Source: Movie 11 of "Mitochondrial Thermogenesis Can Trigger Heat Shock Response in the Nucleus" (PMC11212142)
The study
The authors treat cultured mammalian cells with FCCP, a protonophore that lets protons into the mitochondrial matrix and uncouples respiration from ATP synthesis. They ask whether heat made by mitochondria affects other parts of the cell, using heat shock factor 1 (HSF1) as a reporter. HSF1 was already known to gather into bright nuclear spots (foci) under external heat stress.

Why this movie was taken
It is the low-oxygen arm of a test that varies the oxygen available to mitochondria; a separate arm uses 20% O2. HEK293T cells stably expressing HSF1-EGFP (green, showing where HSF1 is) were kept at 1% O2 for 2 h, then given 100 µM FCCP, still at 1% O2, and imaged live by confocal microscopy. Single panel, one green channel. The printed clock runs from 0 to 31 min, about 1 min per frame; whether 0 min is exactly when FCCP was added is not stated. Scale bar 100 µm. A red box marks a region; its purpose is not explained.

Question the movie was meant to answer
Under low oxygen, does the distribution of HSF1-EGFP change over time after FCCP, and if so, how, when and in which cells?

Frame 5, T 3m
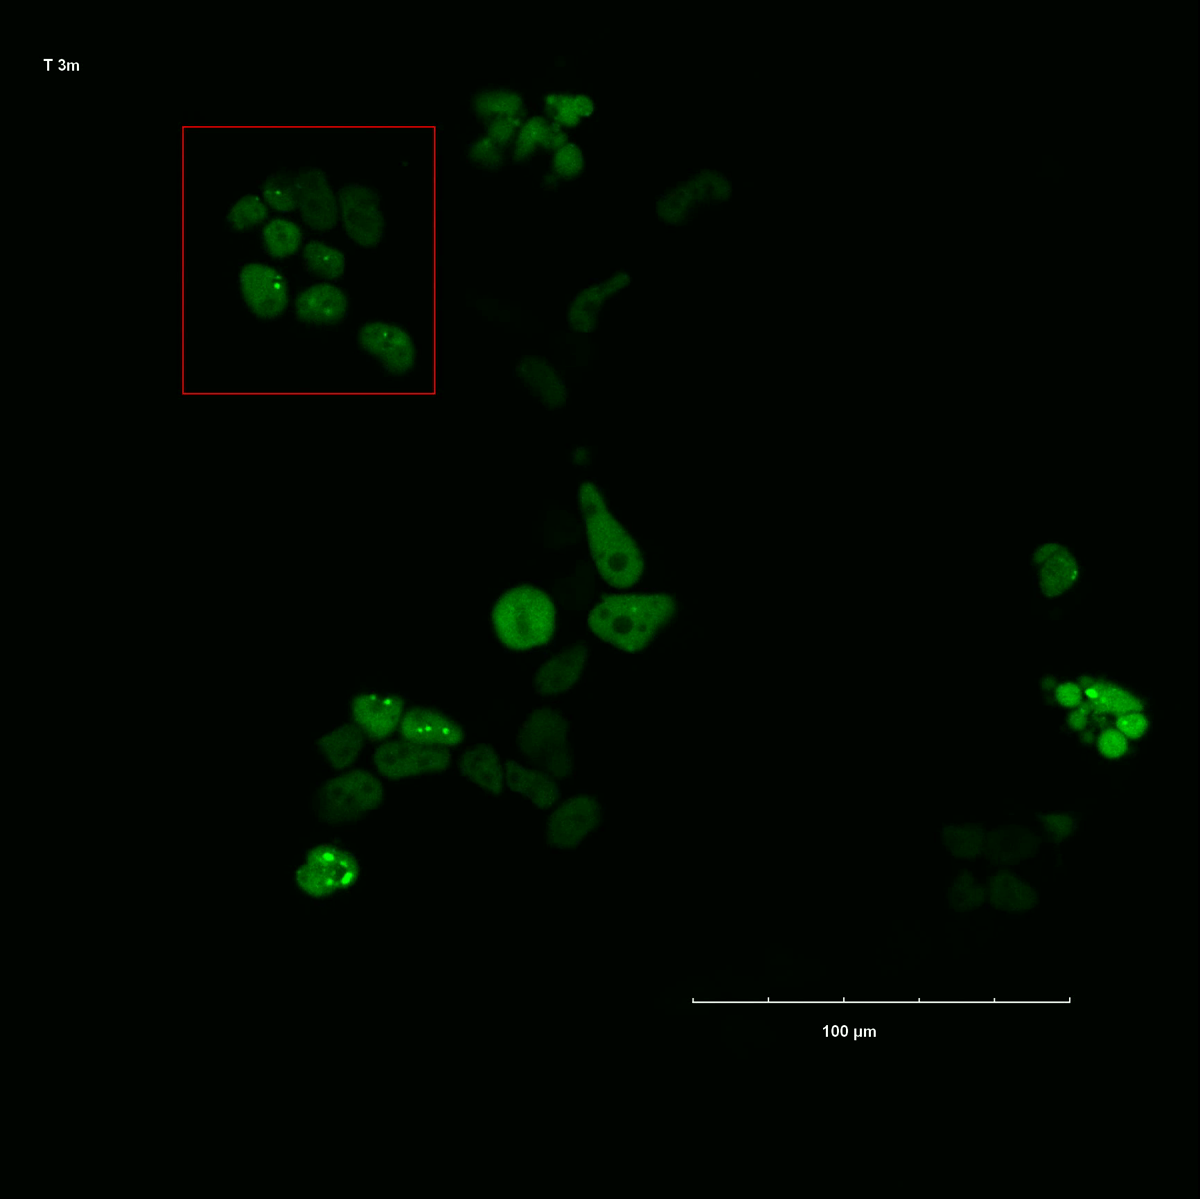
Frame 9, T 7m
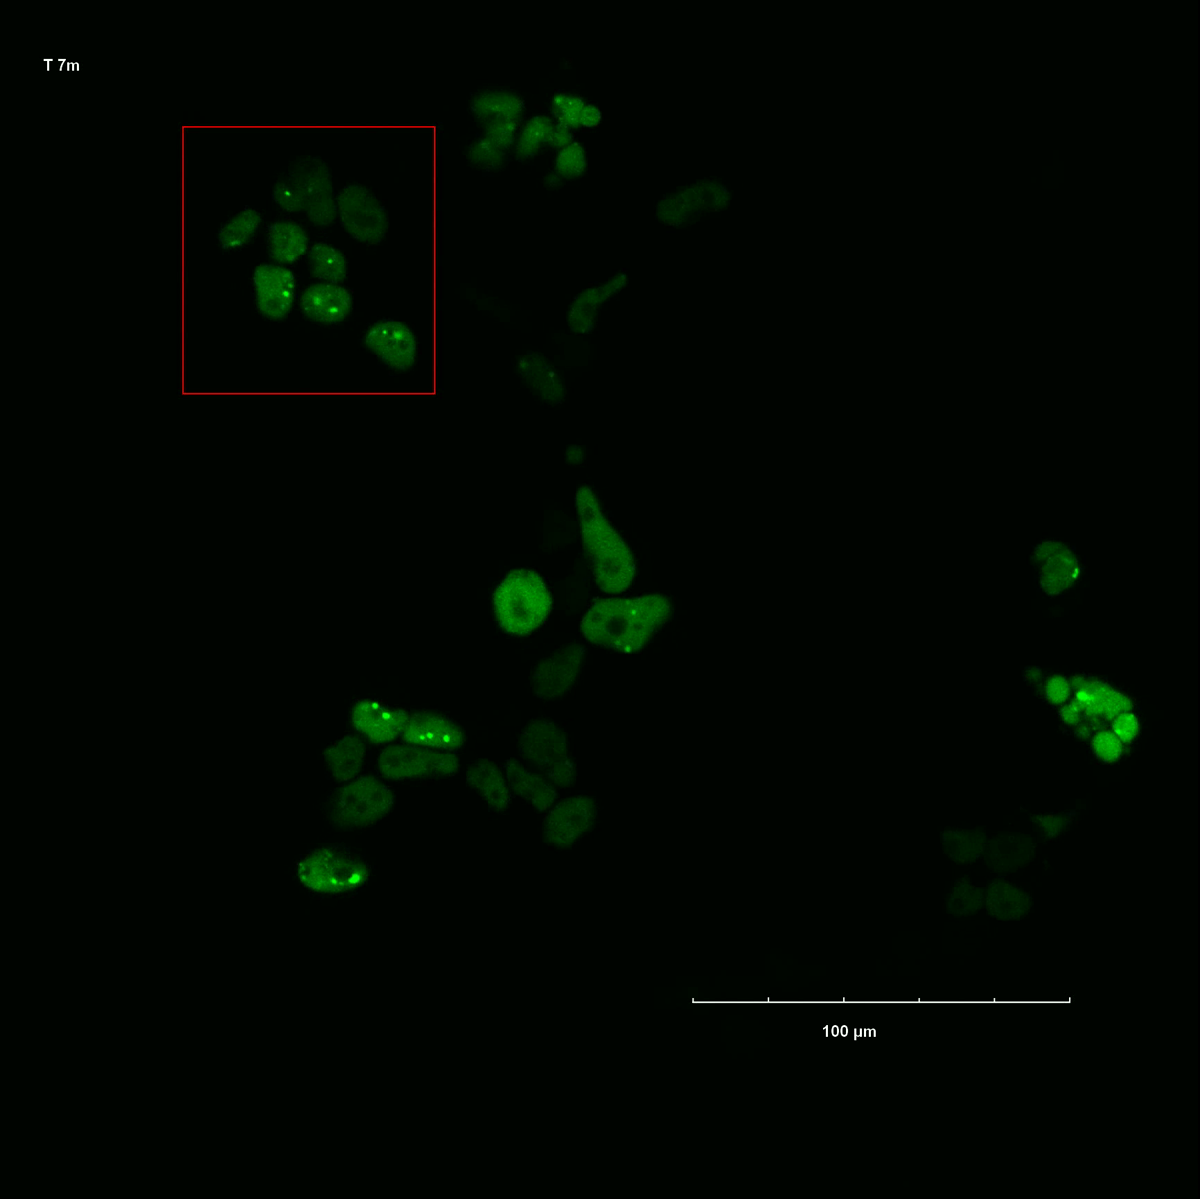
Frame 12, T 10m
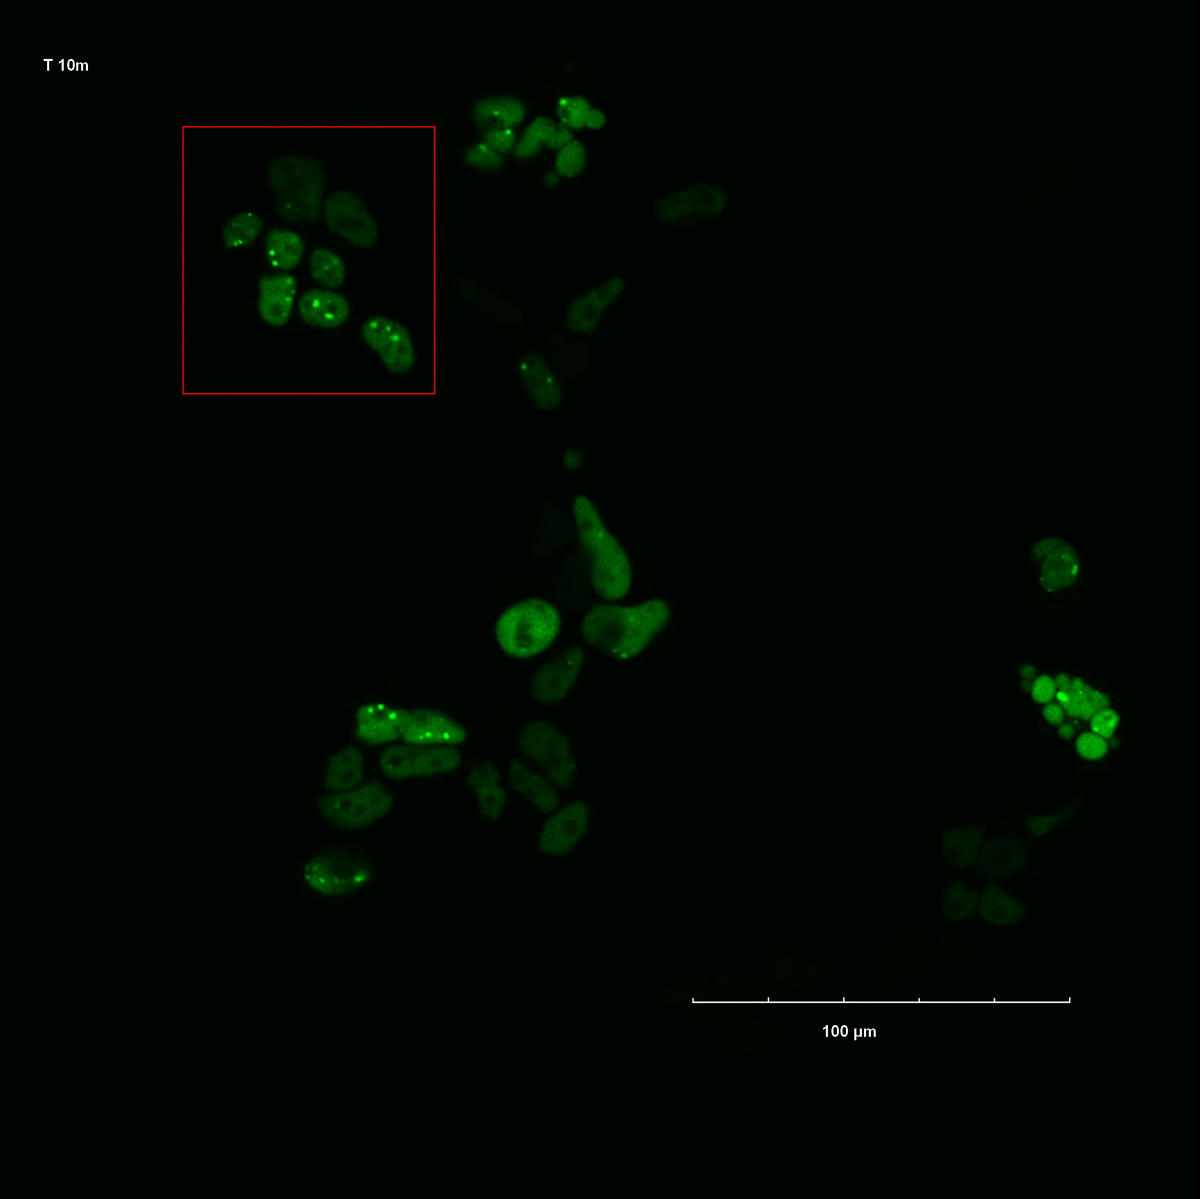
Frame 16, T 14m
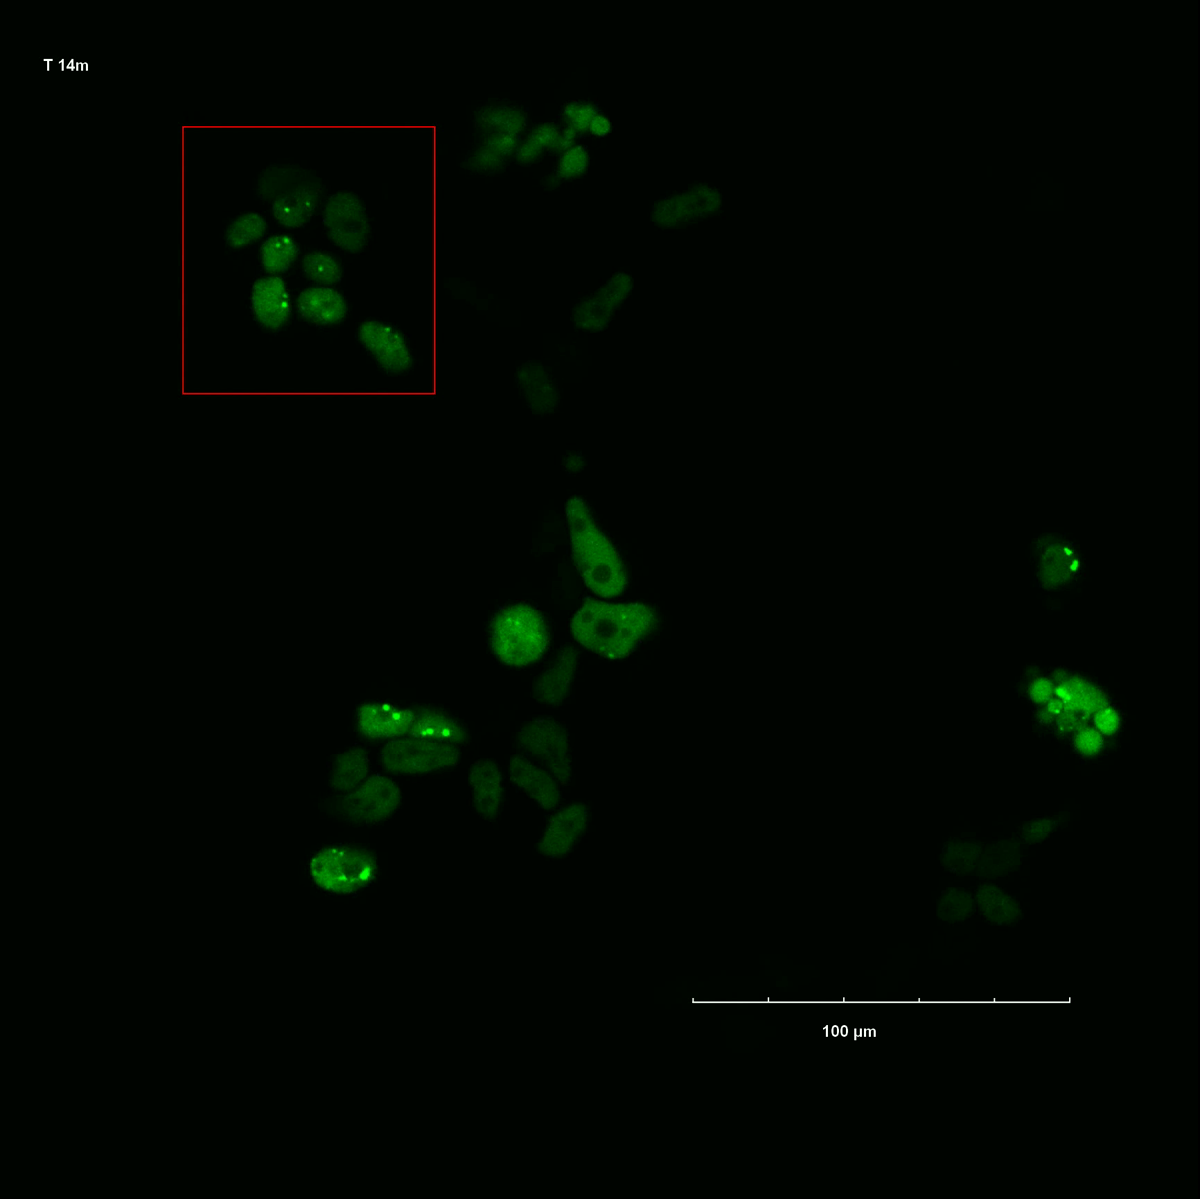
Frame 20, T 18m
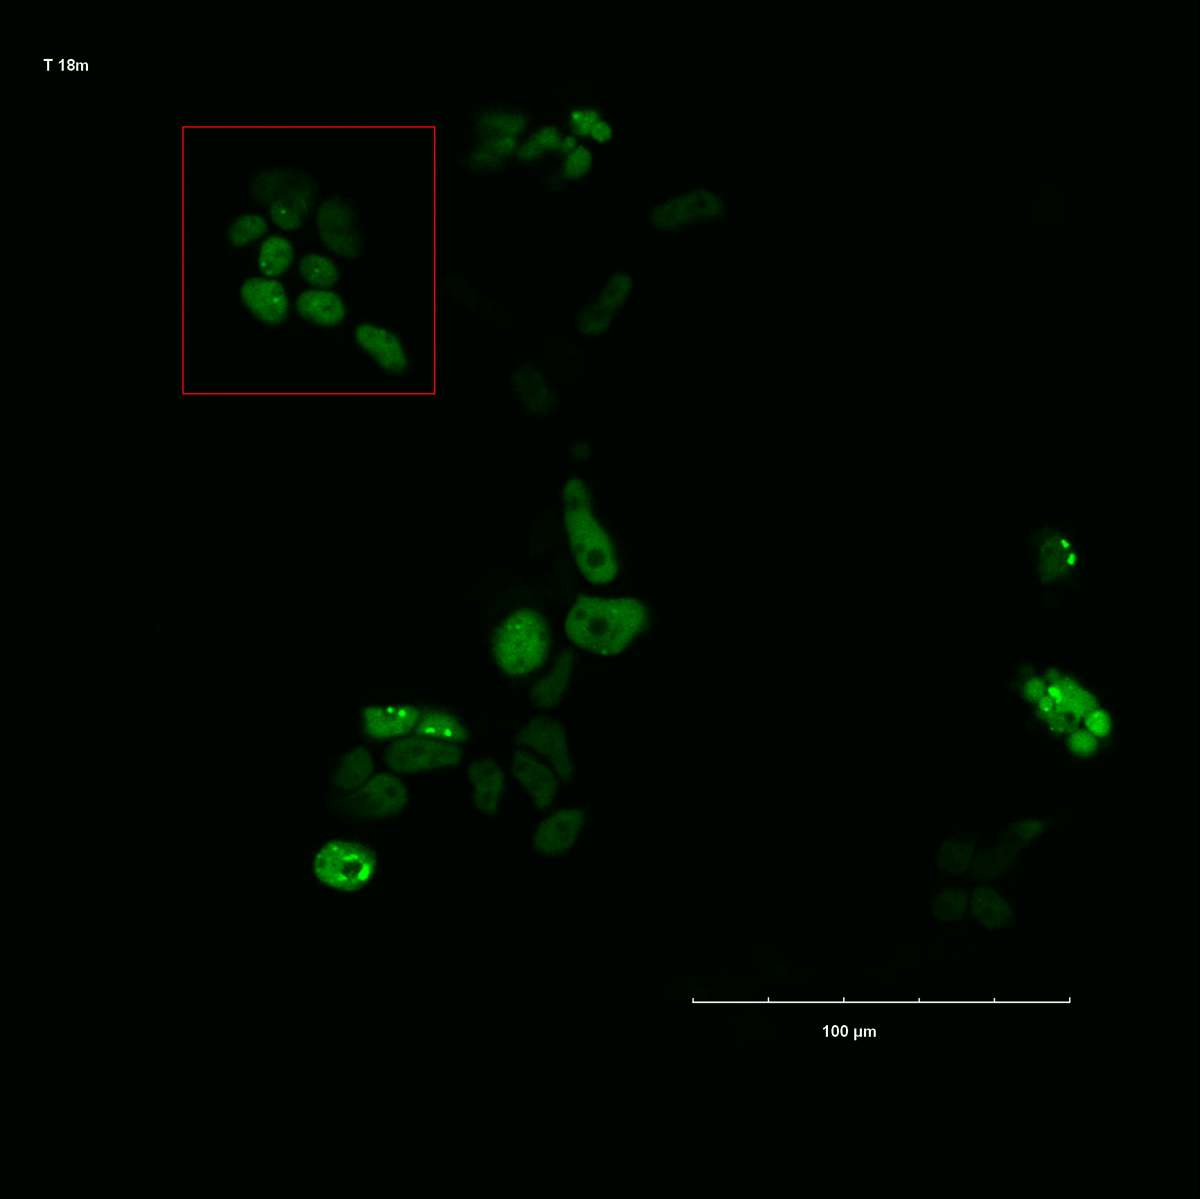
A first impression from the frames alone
A low-expressing cell builds two intense HSF1 bodies that do not dissolve while its diffuse pool seems to shrink. Seen: the cell is nearly smooth at 0 min, has bright edge spots by 2-3 min and two very bright bodies from about 12 min that last to 31 min, while the rest of the nucleus looks dimmer and smaller. The boxed cells lose foci over the same period. Inference: HSF1 may pass from exchanging foci to a long-lived, gel-like or aggregated state that drains the soluble pool. In other work, prolonged stress has been linked to less dynamic HSF1 condensates and poorer survival. The neighbouring dying cell raises local damage as an alternative.

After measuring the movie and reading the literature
One cell keeps its heat-shock spots, others dissolve
In low oxygen, most cells given an uncoupler form small nuclear spots of the stress protein HSF1 that fade within the half-hour, but one cell outside the authors' boxed region grows two large bright bodies that stay to the end while the HSF1 spread through the rest of its nucleus, seen in one optical slice, falls by about a third.

The tests that would settle the cause, bleaching recovery, unsaturated z-stacks, a viability dye and a second low-oxygen movie, cannot be run on this file. What follows rests on one cell in one plane.

When HEK293T cells at 1% oxygen receive FCCP, HSF1 briefly gathers into nuclear spots. The paper reports that these disappear within 30 min and plots zero per cell at 25 and 30 min. Six of six fully tracked boxed nuclei with spots at frame 12 agree. The first reader noticed a cell outside the box that does not.

That cell starts without bright bodies. One appears at clock 2 min and grows; a second is clear from frames 13-14; both remain at the end. Of 17 fully tracked nuclei with spots at frame 12, two keep more than 3% of their signal in spots, and the other one had blobs before the response. Four more keep traces of 2% or less. The target's diffuse signal falls to 0.65 of its start, the lowest of 27 nuclei, whose median is 1.04, so general bleaching is not the cause.

Three details need correction. The cell is not a low expresser but mid-range. Its apparent shrinkage reverses at a focus jump. The sudden second body partly came into focus. The same jump removes spots from two other nuclei, so dissolution is firm only for the boxed cells.

Do the bodies drain the soluble pool? Growth and diffuse loss coincide in frames 14-29. But the bodies explain only about 58% of the in-plane loss, the diffuse signal falls first, and boxed nuclei with a similar share in foci lose much less. Draining alone is therefore not supported.

A gel-like state is untested. HSF1 in heat-shock bodies exchanges over about a minute, so bodies can last while molecules turn over. Persistent gel-like HSF1 linked to apoptosis is already described (the primary paper could not be opened). The nucleus stays intact to 31 min, and its fate is unknown.

Other movies give no clean repeat. With FCCP in normal medium some nuclei score 22-36% of signal in spots. After washout, nuclei with spots fall from 43% to 8%, and the three slow sites I checked all fade.

I commit to variation between cells in resolving HSF1 bodies, cause unknown, with damage as the main rival: a real, unreported exception of a known kind.

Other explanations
1. Damaged or dying cell losing soluble HSF1, bodies secondary (about 20%). For: next to a fragmented cell; diffuse loss exceeds body gain; the other persistent-blob cell was abnormal at the start. Against: no blebbing or fragmentation by 31 min and area normal at the end.
2. Gel-like or aggregated HSF1 draining the pool (about 15%). For: growth without fusion, persistence, diffuse loss. Against: diffuse loss outpaces bodies early and exceeds that of boxed nuclei with a similar share in foci; no exchange measure; HSF1 bodies can last while exchanging in about a minute.
3. Focus artefact (about 5% for persistence; explains the apparent shrinkage and part of the sudden second body). For: area and body signal jump at frame 30. Against: diffuse stays 41 and both bodies survive.
4. Bleaching (rejected): other nuclei have median 1.04.
5. Foci elsewhere lost from focus rather than dissolved: plausible for the pair near x 370-430, y 700-740, which hold foci to frames 28-29 and lose most at the frame-30 step. So the contrast with 'others dissolve' is firm for the boxed cells only.
6. Low expression (rejected): mid-range.

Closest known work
Nearest opened: PMC12687440 (review, passages read): nuclear stress bodies up to 3 µm; persistent gel-like HSF1 condensates called an early indicator of apoptosis, citing Gaglia 2020.
PMC11863153 (passages read): bodies resolve on recovery but become gel-like under prolonged stress and may mediate apoptosis; oxidation lowers mobility in Hsf1 droplets.
Gaglia et al. 2020 (PMC7135912): tried, not in the collection; known only through those papers.
PMC3704536 (passages read): HSF1-eGFP in heat-shock bodies recovers with half-time 65 s, full in about 600 s, so long life does not prove gel.
PMC12918812 (preprint, passages read): HSF1 condensates under several stresses, including cobalt chloride.
PMC8124827 (abstract only): blocking granules raises heat-induced apoptosis, so foci need not signal death.
Same: HSF1 bodies that fail to resolve. Left as new: only one unreported example under FCCP at 1% O2, with its time course.

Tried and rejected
Low expression: rank 16 of 27. Bleaching: other nuclei do not dim. Nuclear shrinkage: reversed at the frame-30 focus step. Conservation of HSF1 between pools: in-plane budget does not close, and one plane with saturated peaks cannot settle it. A clean repeat in movie 7: the three sites checked fade. Whole-frame registration returned zero shift because the fixed overlay dominates, so it says nothing about drift. Very high scores near x 72-108, y 65-107 in a check are the printed clock and were discarded. First crop missed the cell, redone in a check.

